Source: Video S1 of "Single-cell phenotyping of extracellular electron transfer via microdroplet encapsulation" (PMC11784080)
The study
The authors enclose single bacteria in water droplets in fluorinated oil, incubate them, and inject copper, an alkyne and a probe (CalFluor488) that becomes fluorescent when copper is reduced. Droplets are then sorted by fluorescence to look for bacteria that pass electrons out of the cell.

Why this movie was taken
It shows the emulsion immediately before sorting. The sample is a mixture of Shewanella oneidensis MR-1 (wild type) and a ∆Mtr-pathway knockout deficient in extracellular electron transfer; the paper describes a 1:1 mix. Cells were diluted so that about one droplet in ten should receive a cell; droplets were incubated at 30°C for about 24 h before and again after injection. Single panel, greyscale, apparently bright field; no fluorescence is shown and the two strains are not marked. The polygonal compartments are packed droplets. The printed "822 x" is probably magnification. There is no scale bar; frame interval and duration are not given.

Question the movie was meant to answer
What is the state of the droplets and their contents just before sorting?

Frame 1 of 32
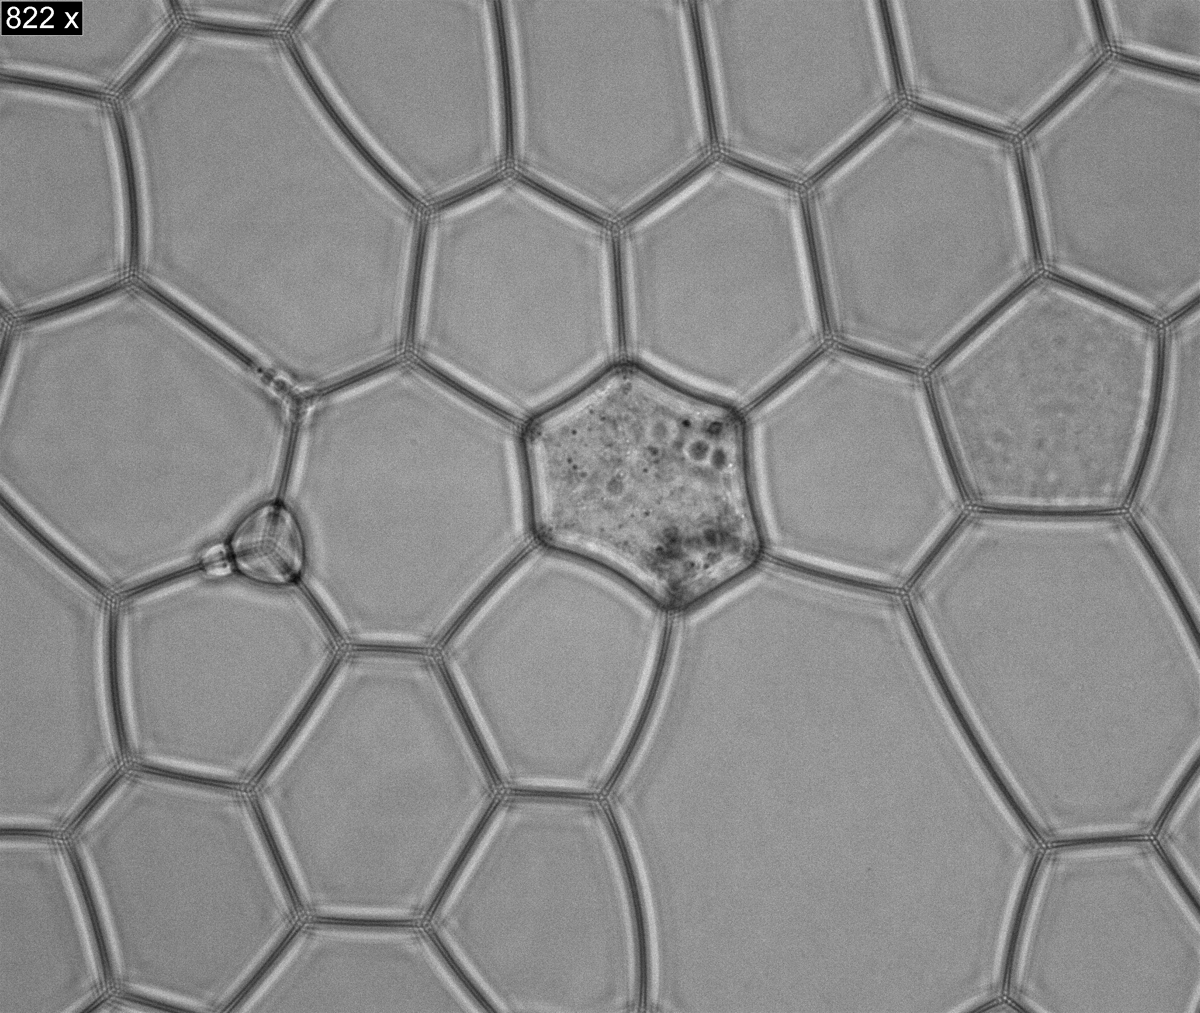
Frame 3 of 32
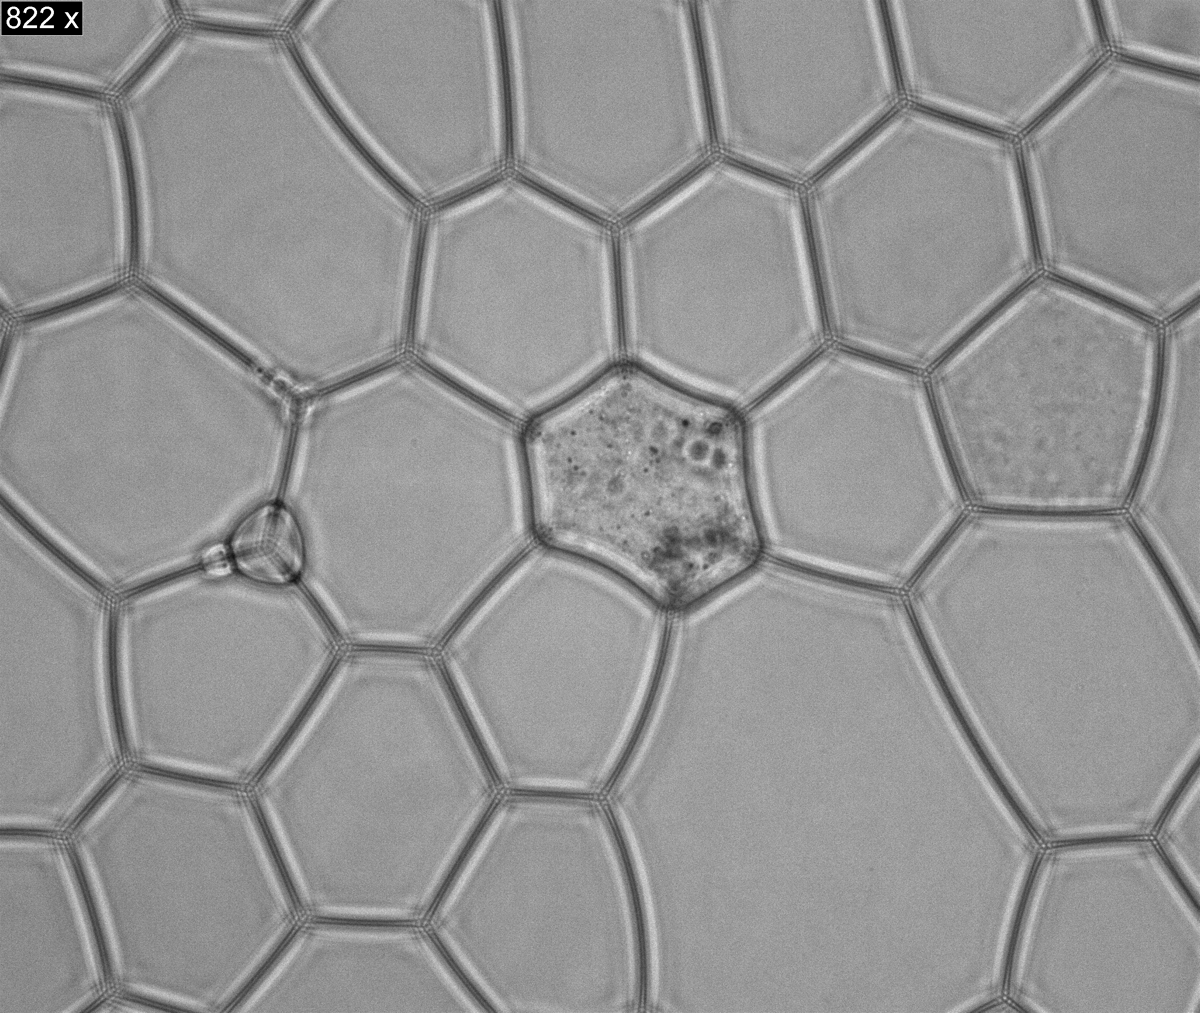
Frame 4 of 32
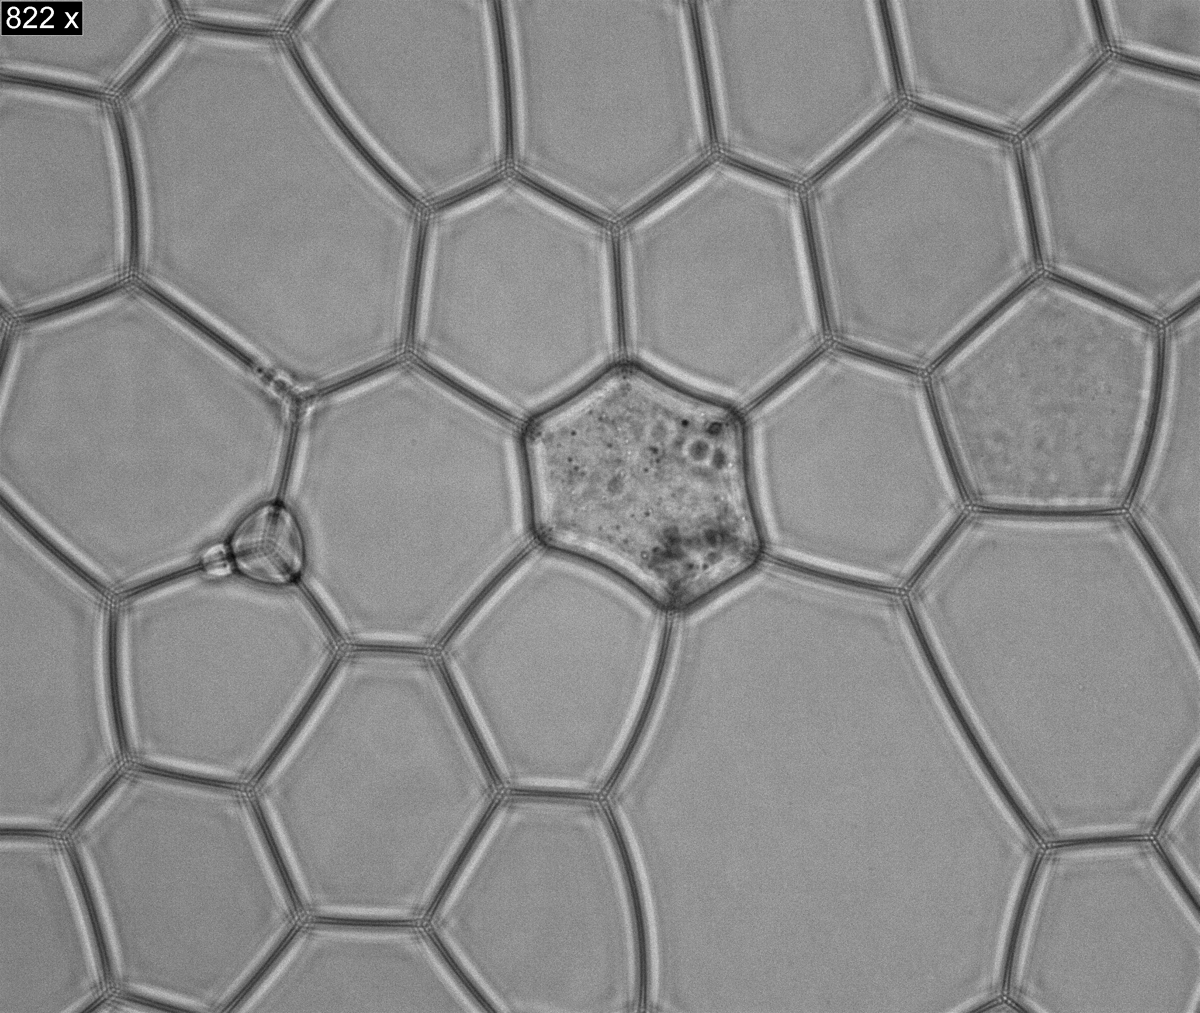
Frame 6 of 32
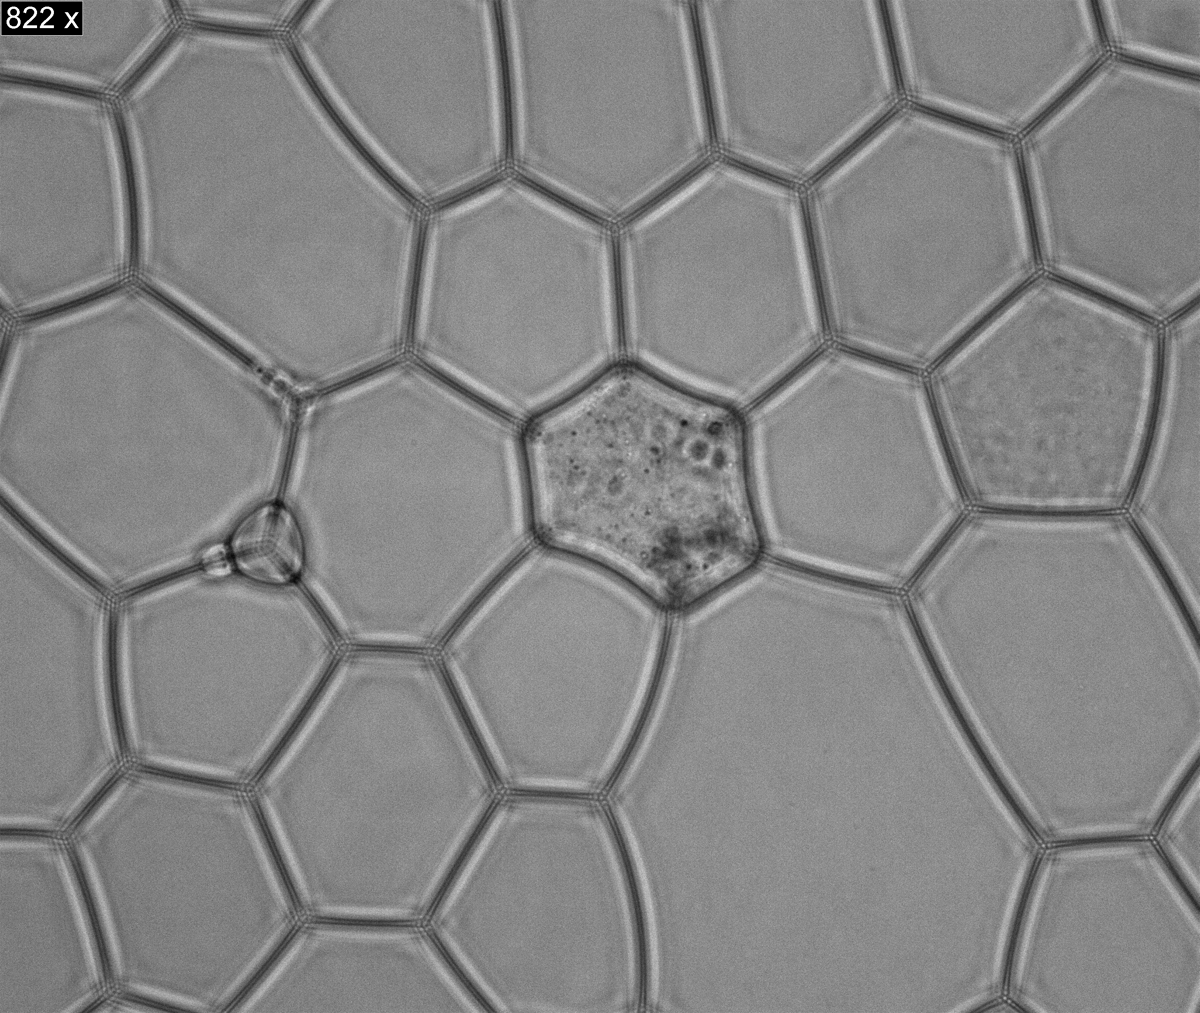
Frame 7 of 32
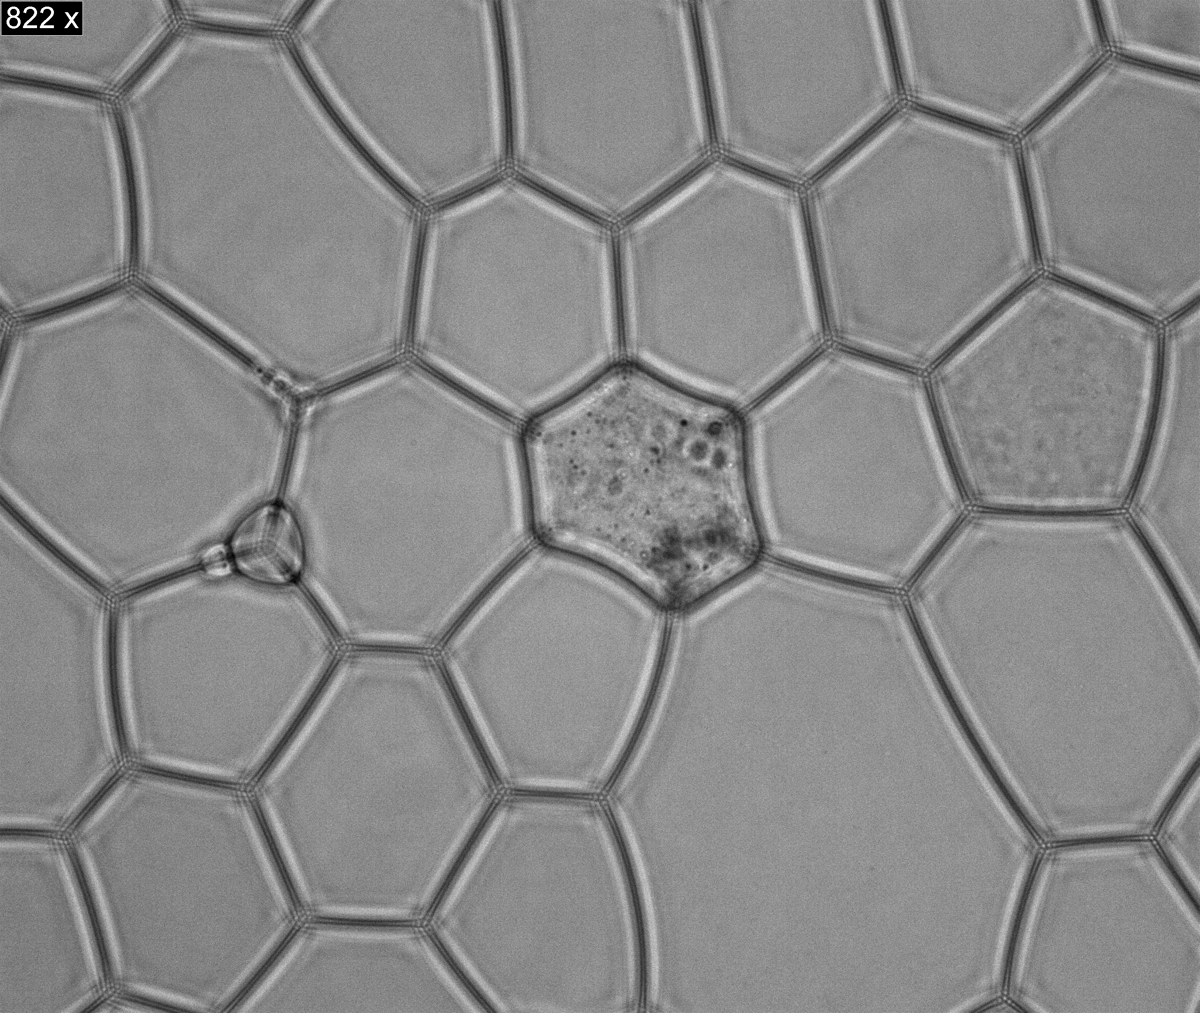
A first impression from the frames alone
Inward-bowed walls on a six-sided droplet suggest weaker films around the crowded culture, not only water loss. The frames show a six-sided crowded droplet with five walls bowing inward, a flat wall toward the largest droplet, and no change in shape through the movie. Established geometry of flat, equilibrated, foam-like packings says that equal film tensions make junction angles equal, so a six-sided cell has no net bowing whatever its volume. Net inward bowing needs narrower corner angles, which implies lower tension in this droplet's own films than in the films between its neighbours. Osmotic shrinkage alone would then not produce it. My inference is that surface-active cell products, adhering cells or reagent-bound material lowered the tension. The sparser mottled droplet does not show similar overall inward bowing, so the presence of material is not enough by itself. This sharpens my earlier notes, which treated water loss as a sufficient cause. Stacked layers, thick oil junctions or incomplete relaxation could break the flat-packing argument. If real, wall shape might reveal dense cultures without a label.

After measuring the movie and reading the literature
Bacteria-crowded droplet has pinched corners and inward-bowed walls
One of the one crowded droplets filmed has unusually sharp corners and walls that curve inward, as if the oil films around it pulled about a quarter less strongly than the films between its empty neighbours, but two crowded droplets in the paper's figure do not clearly show this and a height difference could give the same look.

The tests that would decide the cause could not be run. There is no depth image, no tension measurement, no cell-free emulsion and no second movie. The claim rests on one crowded droplet in one field, and 0 of 2 crowded droplets in the paper's Fig 2g clearly repeat it by eye.

The shape itself is real. The movie shows a packed emulsion with one six-sided droplet crowded with bacteria, one mottled five-sided droplet, and clear ones. I traced walls, fitted arcs and measured turning and corner angles. Five of the crowded droplet's six walls turn inward by 11 to 41 degrees; the sixth, facing the largest droplet, is flat within error. Net turning is -136 degrees where an equal-tension hexagon gives zero, and corners average 97 degrees. Two clear hexagons away from it average 117-118, and the mottled droplet 118. Tracing choices and frames agree. Thirty control angles scatter by 4.2 degrees, and all six crowded corners are narrower than the narrowest of them. Drift is about a pixel.

The geometric argument holds if the packing is flat and relaxed: volume loss then leaves corner angles unchanged (established). The droplet's projected area is not small either. Force balance at the six corners gives films around it 0.76 +/- 0.03 of the tension between neighbours. Walls are smooth arcs, unlike a stiff skin.

Several measurements went against a simple tension reading. The curvature-sum rule gave 0.54, and controls break it by similar amounts, so it does not confirm a flat model. Crowded walls show a single asymmetric dark line and a wider optical border on both sides than 68 sides of other walls. That is what tilted walls or a height mismatch would give, though refractive contrast from dense contents could too. A shorter droplet would lower the projected tension with no change in chemistry.

I therefore keep lower molecular film tension as slightly more likely than not (about 52%), with out-of-plane geometry at 38%. Adhesion is a sub-case: protein bridges lower film tension by a comparable factor in another emulsion (PMC13725418). That a bacterial product is responsible is untested.

The paper does not report wall shape in the text passages, figures (all five opened) and supplement text examined. The nearest work opened is Sorting by Interfacial Tension (PMC9503730), where cells change droplet tension but acid raises it and flow reads it out. What is left as new is a junction-angle readout, seen in one droplet.

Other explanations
1. Out-of-plane geometry, about 38%. A shorter droplet or tilted walls lowers the projected line tension with equal interfacial tension. For: asymmetric single-line profile; wider optical border on both sides; Fig 2g crowded droplets have broad pale borders, one with two offset outlines and a small overlapping droplet. Against: ratio uniform all round; denser contents change refractive index and could give the same optics.
2. Osmotic water loss alone, under 5%. In a flat relaxed packing it does not alter corner angles (established), and projected area is not small. It could act through rival 1 by lowering height.
3. Incomplete relaxation or pinning, about 5%. Against: no trend in 31 frames, uniform angles. Frame interval unknown.
4. Different history (unequal pico-injection, coalescence) changing surfactant or reagent dose. Would also lower molecular tension, so it overlaps the leading reading; not tested.
5. Tracing artefact, under 2%. Stable across trims, methods and frames; controls read normal.
6. Thick oil junctions. Not enough alone in an ideal flat wet foam (decoration theorem, established).

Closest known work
NEAREST, opened in passages: PMC9503730, Sorting by Interfacial Tension. Same: cell metabolism alters the tension of a surfactant-coated droplet, used label-free. Differs: T cells, lower pH RAISES tension (opposite sign), read by flow on a rail. Left as new: a junction-angle readout in a packed bacterial emulsion, and a decrease, for one droplet.
PMC13725418 (passages): protein nanoparticles bridge droplets; film tension = 2 sigma cos(theta), contact angles 39-47 deg. Same: adhesion lowers film tension by a comparable factor. Differs: oil-in-water, plant protein, no bacteria.
PMC9958105 (passages): unequal effective tensions give junctions away from 120 deg. Differs: solid 2D domes.
PMC12612114 (passages): bacteria in isolated fluorosurfactant droplets; no wall geometry in those passages.
PMC8904243, PMC11623092: search abstracts only, not opened; bacteria or an outer-membrane protein at oil-water interfaces.

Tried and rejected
Curvature-sum rule as an independent tension estimate: 0.54, controls violate it by a similar amount, so neither confirms nor refutes. Optical border width as a test of height mismatch: wider at the crowded walls, which counts toward the rival but cannot be separated from refractive contrast. Water loss from projected area: not small. Change over time: none beyond error. Fig 2g corner angles: by eye only. Failed automatic traces (x-z, C-L, I-J) were dropped.

